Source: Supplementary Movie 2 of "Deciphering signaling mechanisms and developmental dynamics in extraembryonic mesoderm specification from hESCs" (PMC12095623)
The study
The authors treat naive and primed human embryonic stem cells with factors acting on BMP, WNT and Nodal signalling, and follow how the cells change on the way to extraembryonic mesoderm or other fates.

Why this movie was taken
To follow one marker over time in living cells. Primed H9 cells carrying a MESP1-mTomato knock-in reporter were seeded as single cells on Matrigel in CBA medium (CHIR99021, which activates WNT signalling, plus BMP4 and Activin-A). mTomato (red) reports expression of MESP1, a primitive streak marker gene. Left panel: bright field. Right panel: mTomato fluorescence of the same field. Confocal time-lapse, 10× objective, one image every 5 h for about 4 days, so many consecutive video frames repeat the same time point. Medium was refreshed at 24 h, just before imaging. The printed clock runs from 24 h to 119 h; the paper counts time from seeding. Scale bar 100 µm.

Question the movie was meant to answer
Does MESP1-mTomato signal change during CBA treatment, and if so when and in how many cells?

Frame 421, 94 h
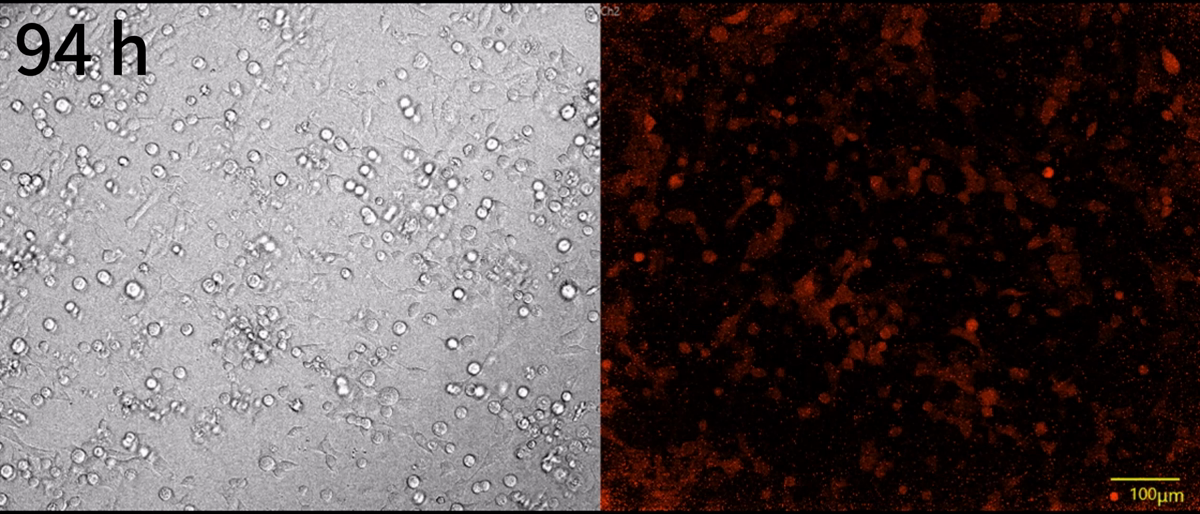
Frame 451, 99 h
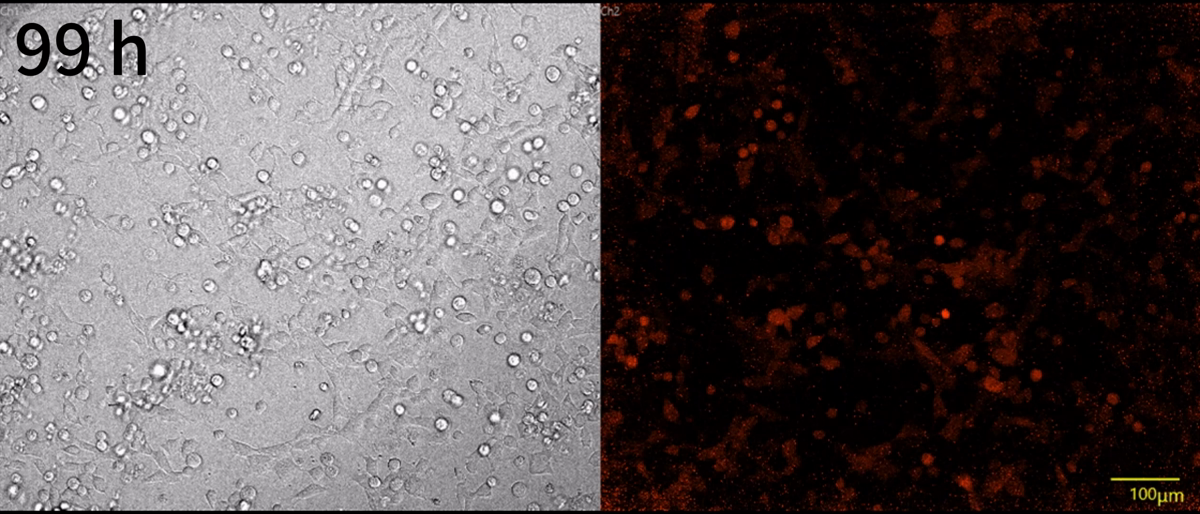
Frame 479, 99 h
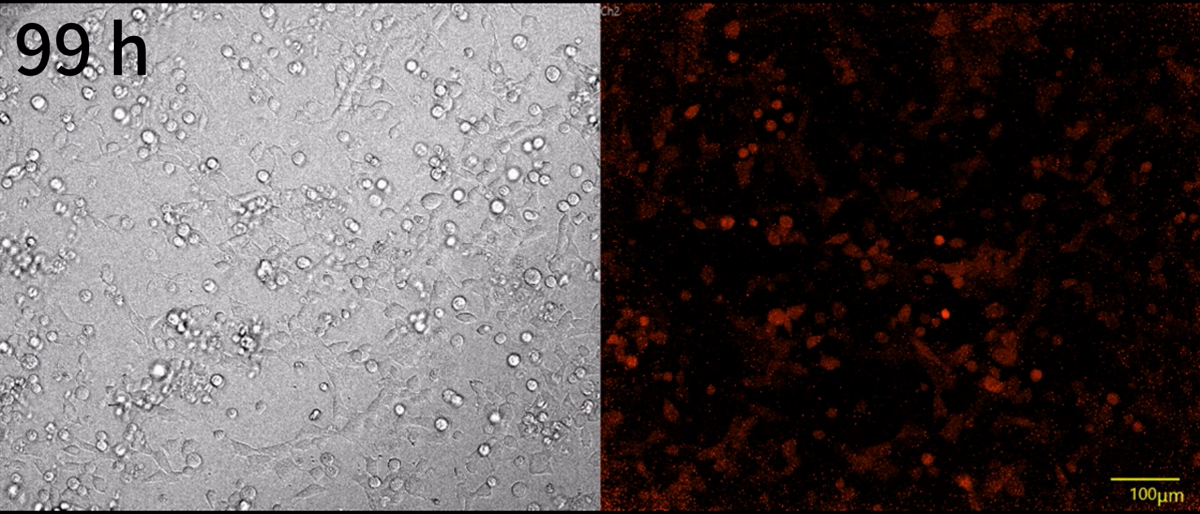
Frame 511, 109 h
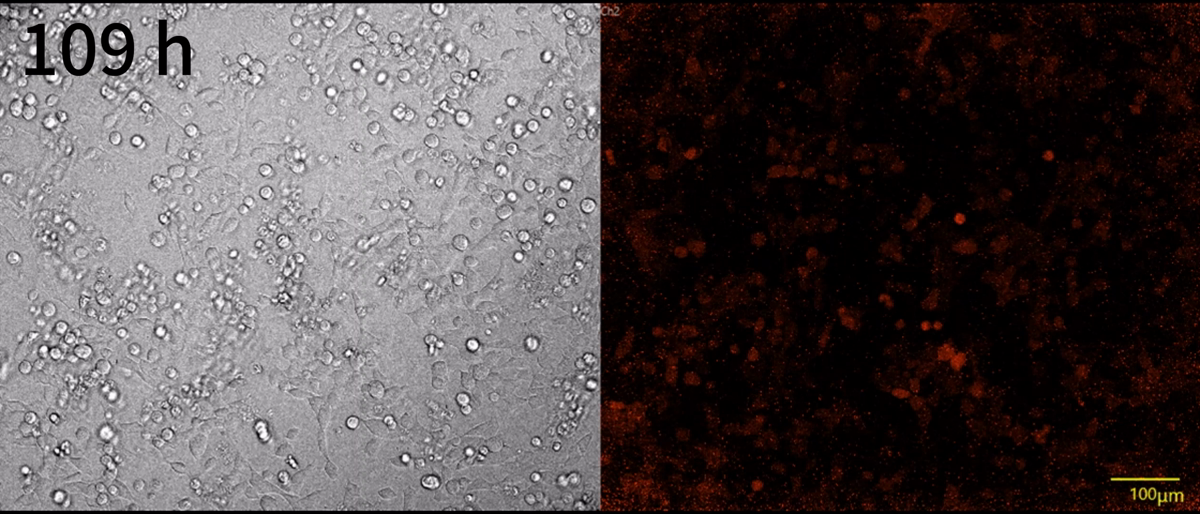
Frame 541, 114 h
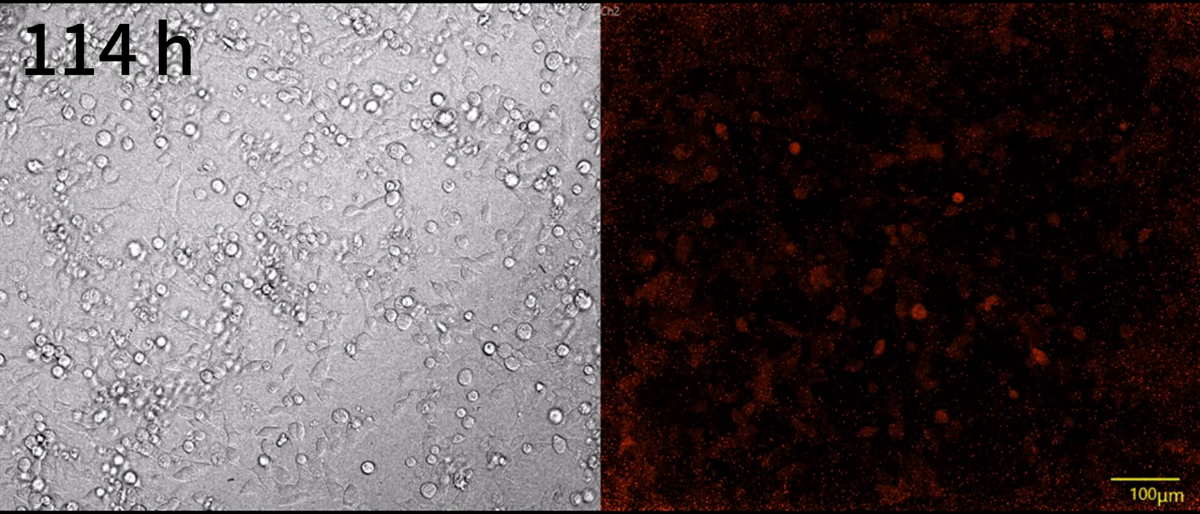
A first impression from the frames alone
A long-lived aggregate of mostly reporter-dark rounded cells appears at a hub of attached MESP1-reporter cells. Frames: at 94 h, spread mTomato-positive cells form a branched group that partly encloses a dark gap. Registering the two panels by eye puts the bright-field clump of rounded cells on or next to that gap. A clump stays in roughly the same neighbourhood (within several tens of µm) from 94 to 119 h, while the attached cells around it rearrange and isolated round cells move. Other clumps become dense by 119 h and are almost dark for mTomato. This suggests anchored sites rather than random settling of debris. Possible explanations (inference): attached mesoderm-like cells capture or engulf dying cells; rounded cells bud from or adhere to a flat layer, as in early blood-forming or blast-colony cultures; or cells that have shut off MESP1 condense. The notes describe clumping but not the link between the first clump and the attached hub. Identity across 5 h gaps is likely but unproven.

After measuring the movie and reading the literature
Debris-like cell clumps gather as reporter fades
Late in the movie small round cells and fragments gather in loose clumps over a layer of spread cells, but the clump that first looked special is not dark for the reporter, cannot be followed as one object, and is most simply dying-cell debris.

Three tests went against the finding, so they come first. The 94 h clump is not dark, it cannot be followed to 119 h, and attached reporter cells do not foretell where clumps form. Death, uptake and firmness of attachment could not be tested.

Primed human ES cells under CHIR, BMP4 and Activin-A switch the MESP1 reporter on and off on the way to extraembryonic mesoderm. At 94 h a clump of rounded bodies does lie beside spread reporter-positive cells. It is 1 of 26 clumps in the field then, and clumps exist earlier. Movie 1, the same field merged, shows red round cells within it; its red is at the 98th percentile of random discs and above its ring. Field-wide, clumped bodies are about as red as other refractile cells. Some bodies are pale, several out of focus above the layer. The final darkness is field-wide: the paper plots reporter-positive cells falling to near zero (Supplementary Fig. 6k).

The clump's track breaks between 99 and 104 h, where the nearest candidate is about 97 µm away, no closer than chance. Other steps are short, so short-term identity is possible.

What survives is modest. Between 104 and 119 h, 28 of 67 clumps overlap a clump 5 h later, where about 10 are expected; 39 do not. From 84 to 104 h it is 34 of 102 against about 16, so recurrence does not begin at 104 h, although in the centre of the field early counts are near chance (12 of 57 against 7.5) and late ones above it (11 of 31 against 2.8). Over 15 h it is gone (r 0.04). Drift and static shading do not explain it. This argues against purely random settling.

Clumps and red overlap at the same moment in all nine time points tested, more weakly once refractile pixels are removed, but neither predicts the other 5 h later. Debris resting on crowded cells and active holding both fit.

My reading, inferred from shape, is that dying and fragmented cells stick together over a filling layer in a well whose imaging Methods mention only the 24 h medium change. The routine day-5 culture looks cleaner. Blood-forming budding is unlikely: blood markers are nearly absent in primed day-5 cells, though washing could lose loose cells. Uptake by neighbours is known elsewhere (PMC6796833) and unshown here.

The paper does not discuss the clumps, though Fig. 6l shows them at 104 h. This is one field without a replicate. Ten-minute imaging with a death dye and a gentle wash would settle it.

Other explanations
1. Attached mesoderm-like cells hold or engulf dying cells (about 17%). For: site recurrence, same-time overlap with red outside refractile pixels, known uptake by non-professional neighbours. Against: no lagged link to red, no uptake visible, most sites not retained. Untested: uptake.
2. MESP1-off living cells condensing (about 6%). For: pale bodies in clumps. Against: clumps are no darker than other refractile cells in most time points (slightly darker at 99 and 109 h), and reporter loss is field-wide.
3. Blood-forming or blast-like budding (about 3%). For: rounded cells over a flat layer. Against: no CD31 or CD34 in primed CBA day 5 (Fig. 7g); PECAM1, HHEX, CD34 and CDH5 almost absent in primed day-5 single cells apart from scattered HHEX-positive ones (Supplementary Fig. 7d). Limit: fixation, washing and dissociation could lose loosely held cells, so this does not test the clumps themselves.
4. Imaging artefact (about 4%). Clumps are real in bright field, but pallor of bodies above the layer is partly confocal out-of-focus loss (inference). No stage shift was found; the control shift was recovered at 0.82. A static shading pattern does not explain the late persistence.

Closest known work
Nearest opened: PMC6796833: live non-professional cells (NIH3T3, L929) pull in, wrap and engulf dying neighbours, shown with dyes and movies. Same idea as rival 1; there uptake is shown, here it is not. Left as new: only that clump sites over a human extraembryonic-mesoderm-like layer recur above chance over 5 h, in one field.
PMC12095623 (opened): same movie, reporter decline; does not discuss clumps.
PMC3299713 (passages read): roughly linear cell death during Activin-A, with or without FGF2/BMP4, induction of hESC; endoderm protocol, no clump imaging.
PMC11839190 (passages read): extraembryonic mesoderm from primed hESC by CHIR in deliberately formed 3D aggregates, not loose clumps on a layer.
Not opened: PMC2680830 (human ES blast cells, semisolid medium), PMC7295063 (MESP1-mTomato line).

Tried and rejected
Identity of one clump from 94 to 119 h: breaks at 99-104 h. Hub predicts clump: no lagged correlation, while the same test detects the same-time link. Stage drift: none. Static shading as the cause of late persistence: rejected. My own first statement that sites are retained only from about 104 h: withdrawn, because earlier intervals also exceed chance in whole-field counts (94-99 h 12/26, p<0.004; 89-94 and 99-104 h p 0.02), though mostly not in the centre of the field. Blob size: uninformative, the detector returned its minimum size for both classes. Limits: one field, no death dye, no z-stack, 5 h gaps, my clump thresholds, several p values without multiple-test correction.

